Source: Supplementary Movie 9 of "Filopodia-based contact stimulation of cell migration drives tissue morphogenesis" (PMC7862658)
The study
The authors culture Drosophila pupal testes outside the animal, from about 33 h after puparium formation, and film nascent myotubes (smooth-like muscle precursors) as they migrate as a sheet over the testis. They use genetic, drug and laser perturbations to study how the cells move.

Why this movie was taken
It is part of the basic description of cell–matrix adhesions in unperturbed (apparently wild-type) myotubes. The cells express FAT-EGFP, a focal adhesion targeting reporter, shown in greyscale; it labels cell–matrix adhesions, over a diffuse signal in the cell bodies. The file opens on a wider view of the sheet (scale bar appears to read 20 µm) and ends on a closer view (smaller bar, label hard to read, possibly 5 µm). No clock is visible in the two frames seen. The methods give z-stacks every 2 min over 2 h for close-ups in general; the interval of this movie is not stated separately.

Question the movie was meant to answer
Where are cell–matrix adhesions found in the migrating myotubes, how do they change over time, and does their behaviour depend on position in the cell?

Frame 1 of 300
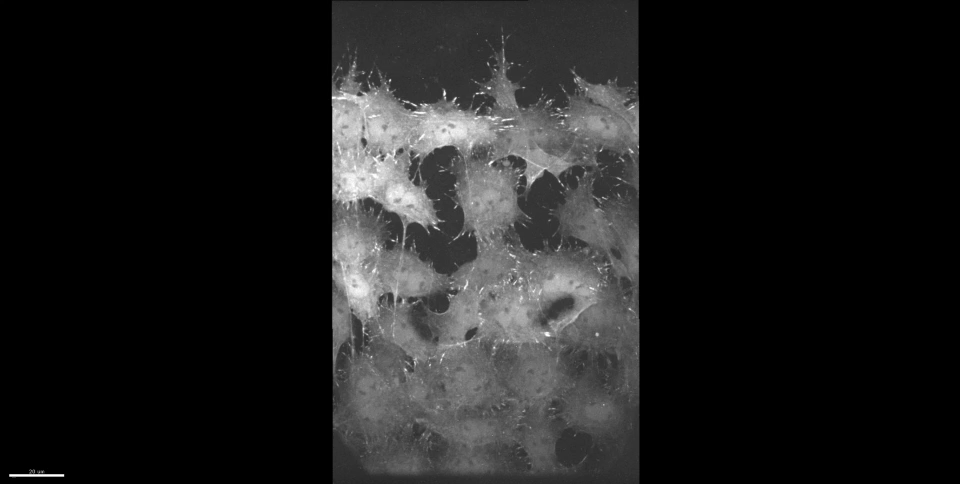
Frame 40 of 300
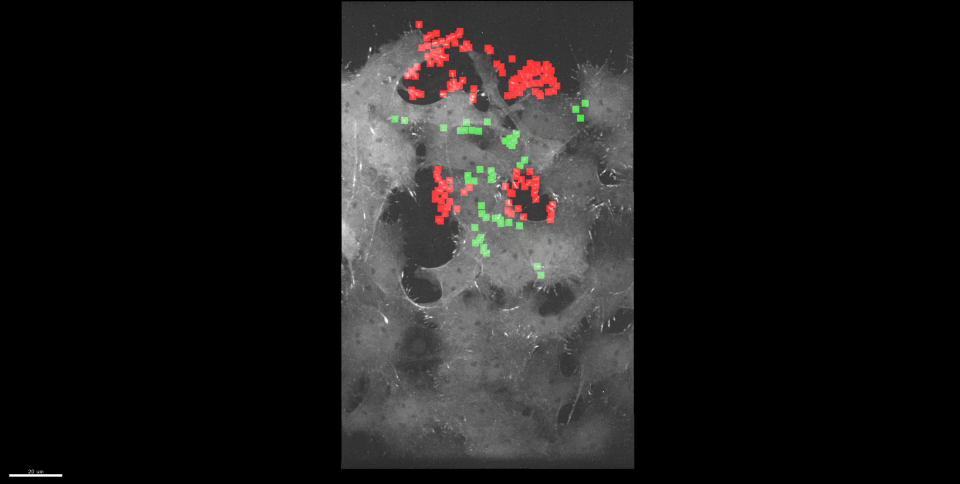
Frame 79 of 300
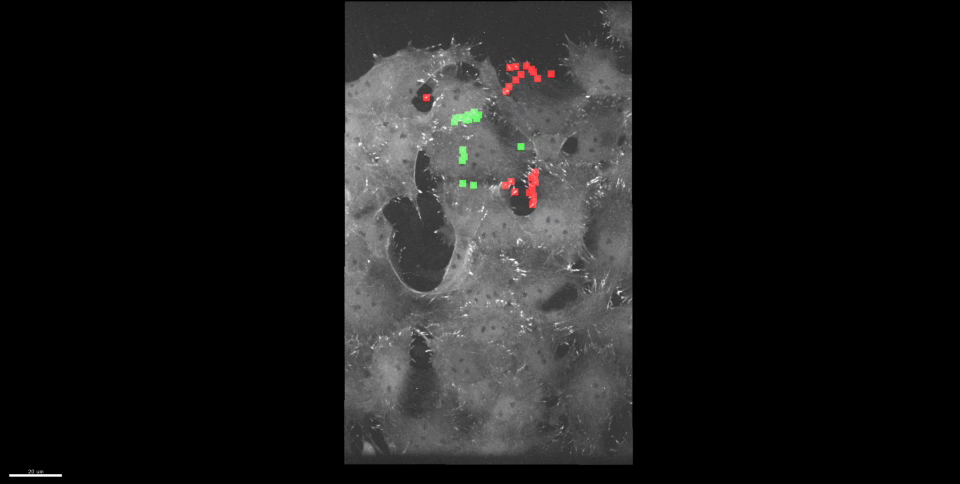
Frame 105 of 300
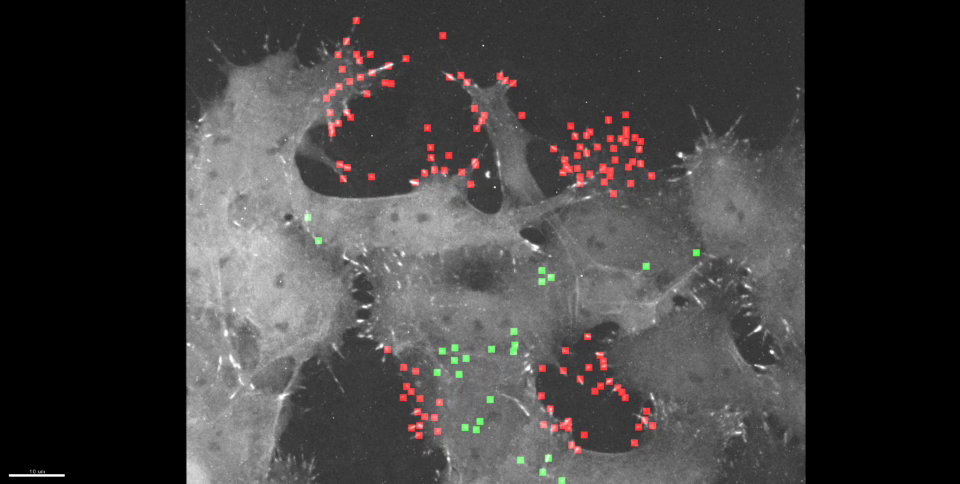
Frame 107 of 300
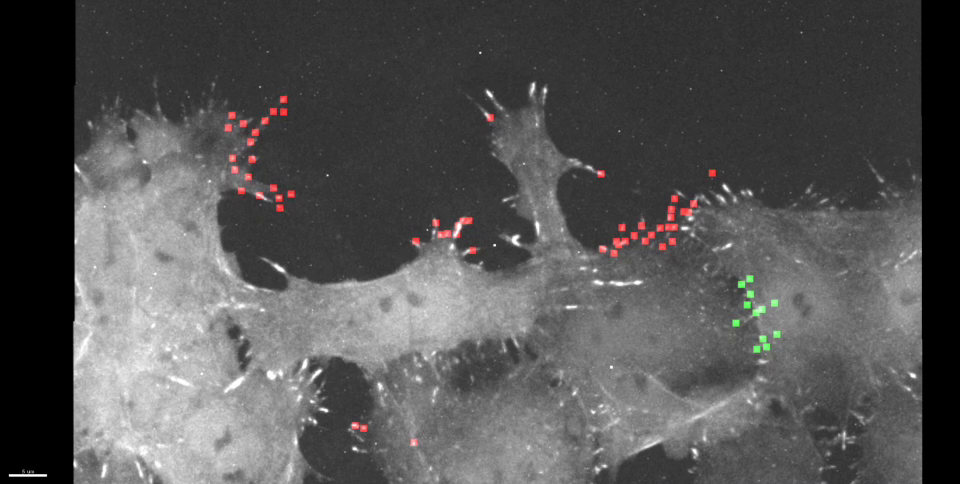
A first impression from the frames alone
Spiky margins far apart in the sheet turn smooth at about the same time, then become protrusive again. Frames show: at each playback start (1, 109, 214) most free edges are jagged with FAT-EGFP spikes. By about 18-26 in the wide view the gap and bay margins are smooth concave arcs. In the front close-up, streaks along the notch fade and the bay edge rounds by about 120-129. In the rear close-up the cell beside the large gap draws in to a smooth arc by 219-231, and spikes return by 240-244. Inference: if the three playbacks show the same roughly 60 images, these changes fall in nearly the same part of real time although the cells lie in different rows. This could be a sheet-wide contraction and recovery, tension passed through contacts, or a response to mounting or the start of illumination. It is not uniform: the upright cell, the flank cell's lobe and the cells beyond keep spiky protrusions throughout.

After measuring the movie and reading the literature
Neighbouring edges smooth and re-spike, not in step
In one fly testis, two of seven tracked cell edges, in different rows, drew back into smooth arcs in the first 20 minutes and later regained some spikes, but the seven edges together were no more in step than chance, so ordinary local retraction is the better reading.

Two tests decide this claim. Synchrony across margins came out against it: among seven margins of one testis, front and rear adhesion densities were not in step beyond chance (p=0.06-0.60), and their minima were no tighter than random. Repetition of edge timing in other testes was not tested, and cause cannot be tested, since no actin, myosin or calcium channel was filmed.

What is seen is smaller. The three playbacks are one image series, and Movie 19's wild-type panel is the same bay, mirrored, unmarked and timed every 2 min. There the bay is jagged at 0 min and a smooth, thinly rimmed arc by 16-24 min. Streaks recover by 60 min, but the floor stays smooth until about 54 min and protruding area barely recovers. In the rear, a tapered cell draws back at 6-14 min and shows spikes again at 30-38 min. Those two of seven margins do overlap in time; the edge facing the rear cell stays spiky.

Some numbers lean the reader's way. Counting streaks alone, four of seven margins have minima at 32-36 min; but the authors' dots hide adhesions then, and adding them scatters the minima and removes most of the bay's dip. The upright cell, named as an exception, also dips in streaks. Seven margins give little power, so weak coupling is not excluded.

The local behaviour is ordinary for these cells. The paper shows near-absent adhesions on actin-cable edges (Fig. 3k), Rho1 pulses with retraction followed by re-protrusion (Fig. 7b) and gaps ringed by cables. Fig. 6k even prints this bay smoothing as a control series. Adhesions at convex and cables at concave edges are known from MDCK colonies. That the bright rims here are cables is inferred.

A remainder: interior adhesions fall and recover in front (22.7, 9.1, 29.4 permille) and rear (22.5, 13.8, 40.0) at every threshold. The two courses track each other (r=0.93), but mainly as slow trends (step changes r=0.23). Dot-free rear bands are noisy and one does not fully recover. By a matched measure 0 of 2 other testes show it, although Movie 10's upper third declines slightly and it was ablated after about 24 min. Brightness drifts too, and steady streak width is only a partial focus control.

Verdict: local smoothing and partial re-spiking seen in two margins; sheet-wide synchrony not supported; the dip is a one-testis lead.

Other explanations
1. Tissue-wide transient after dissection, mounting or start of illumination. For: interior streaks fall and recover in front and rear (r=0.93; no circular shift of 29 gives a higher r), at three thresholds. Against: 0 of 2 other testes. Movie 10 by the same kind of measure goes 39.2, 46.5 (14 min), 44.2 (20 min) before ablation, and Movie 8 goes 11.0 to 18.2 over 36 min, while the method does find the dip in Movie 19 (10.9, about 5.6, 21.7). Shared slow trends inflate r: step changes give r=0.23, and lags from -16 to +4 min fit about equally (0.87-0.92), so timing is loose. Time from mounting is unknown. About 15%.
2. Focus, rendering or bleaching. For: cell brightness falls (front 90 to 59); the wide box changes about 7%. Against: normalised counts, and streak width stays 3.9-5.1 px, which is not a full focus control. About 10% for edge events, 25% for the interior dip.
3. Burned-in dots. They rise from 0 to about 100 in front and hide adhesions; they explain part of the apparent edge dip. Not the bay smoothing, which is seen dot-free.
4. Tension passed through contacts. Not testable: no force, myosin or calcium readout. About 5%.
These overlap and need not sum to one.

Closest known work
Nearest: PMC7862658 (source, opened): same sheet, same bay, and the same local behaviours - cable edges without adhesions, retraction then re-protrusion. Left as new: only the time comparison between rows, which is negative, and an interior adhesion dip in one testis. PMC10482382 (opened): adhesions at convex and actin cables at concave edges of MDCK colonies; same edge dichotomy, different cells, no timing. PMC5769643 (opened by search terms): testis myotubes need Heartless, cadherin, myosin II; nothing found on synchronised retraction. Abstract openings only: PMC12527913, PMC4309897 (gap closure by crawling or cable); PMC7933413 (synchronised filopodia retraction in ovarian somatic cells after EGFR signalling).

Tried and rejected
First segmentation run returned nothing, rewritten. Whole-field protrusion area and tortuosity showed no sheet-wide episode. A whole-tissue measure on Movie 10 was not matched to the interior measure: its upper third fell from 44.5 to 30.6 permille by 20 min, which goes against 'no dip'; the interior measure gives 47.5 to 43.0 there at cut 0.35 (20.5 to 16.5 at cut 0.5), and 38.5 only at 32 min, after ablation. So a small upper-third decline in Movie 10 cannot be excluded. Movie 10's ablation (after about 24 min) spoils it as a later control, though its late rise (39 to 59) resembles the main movie's, so the late rise may be common. Movie 8 lasts only 44 min and has a crowded two-colour view. Movie 19 template matches after 24 min were poor (r 0.60-0.74); its clock was used instead. Margins were fixed boxes, so cells drift between them. Not run: actin or myosin comparison, full focus control, other mounting delays (no data).

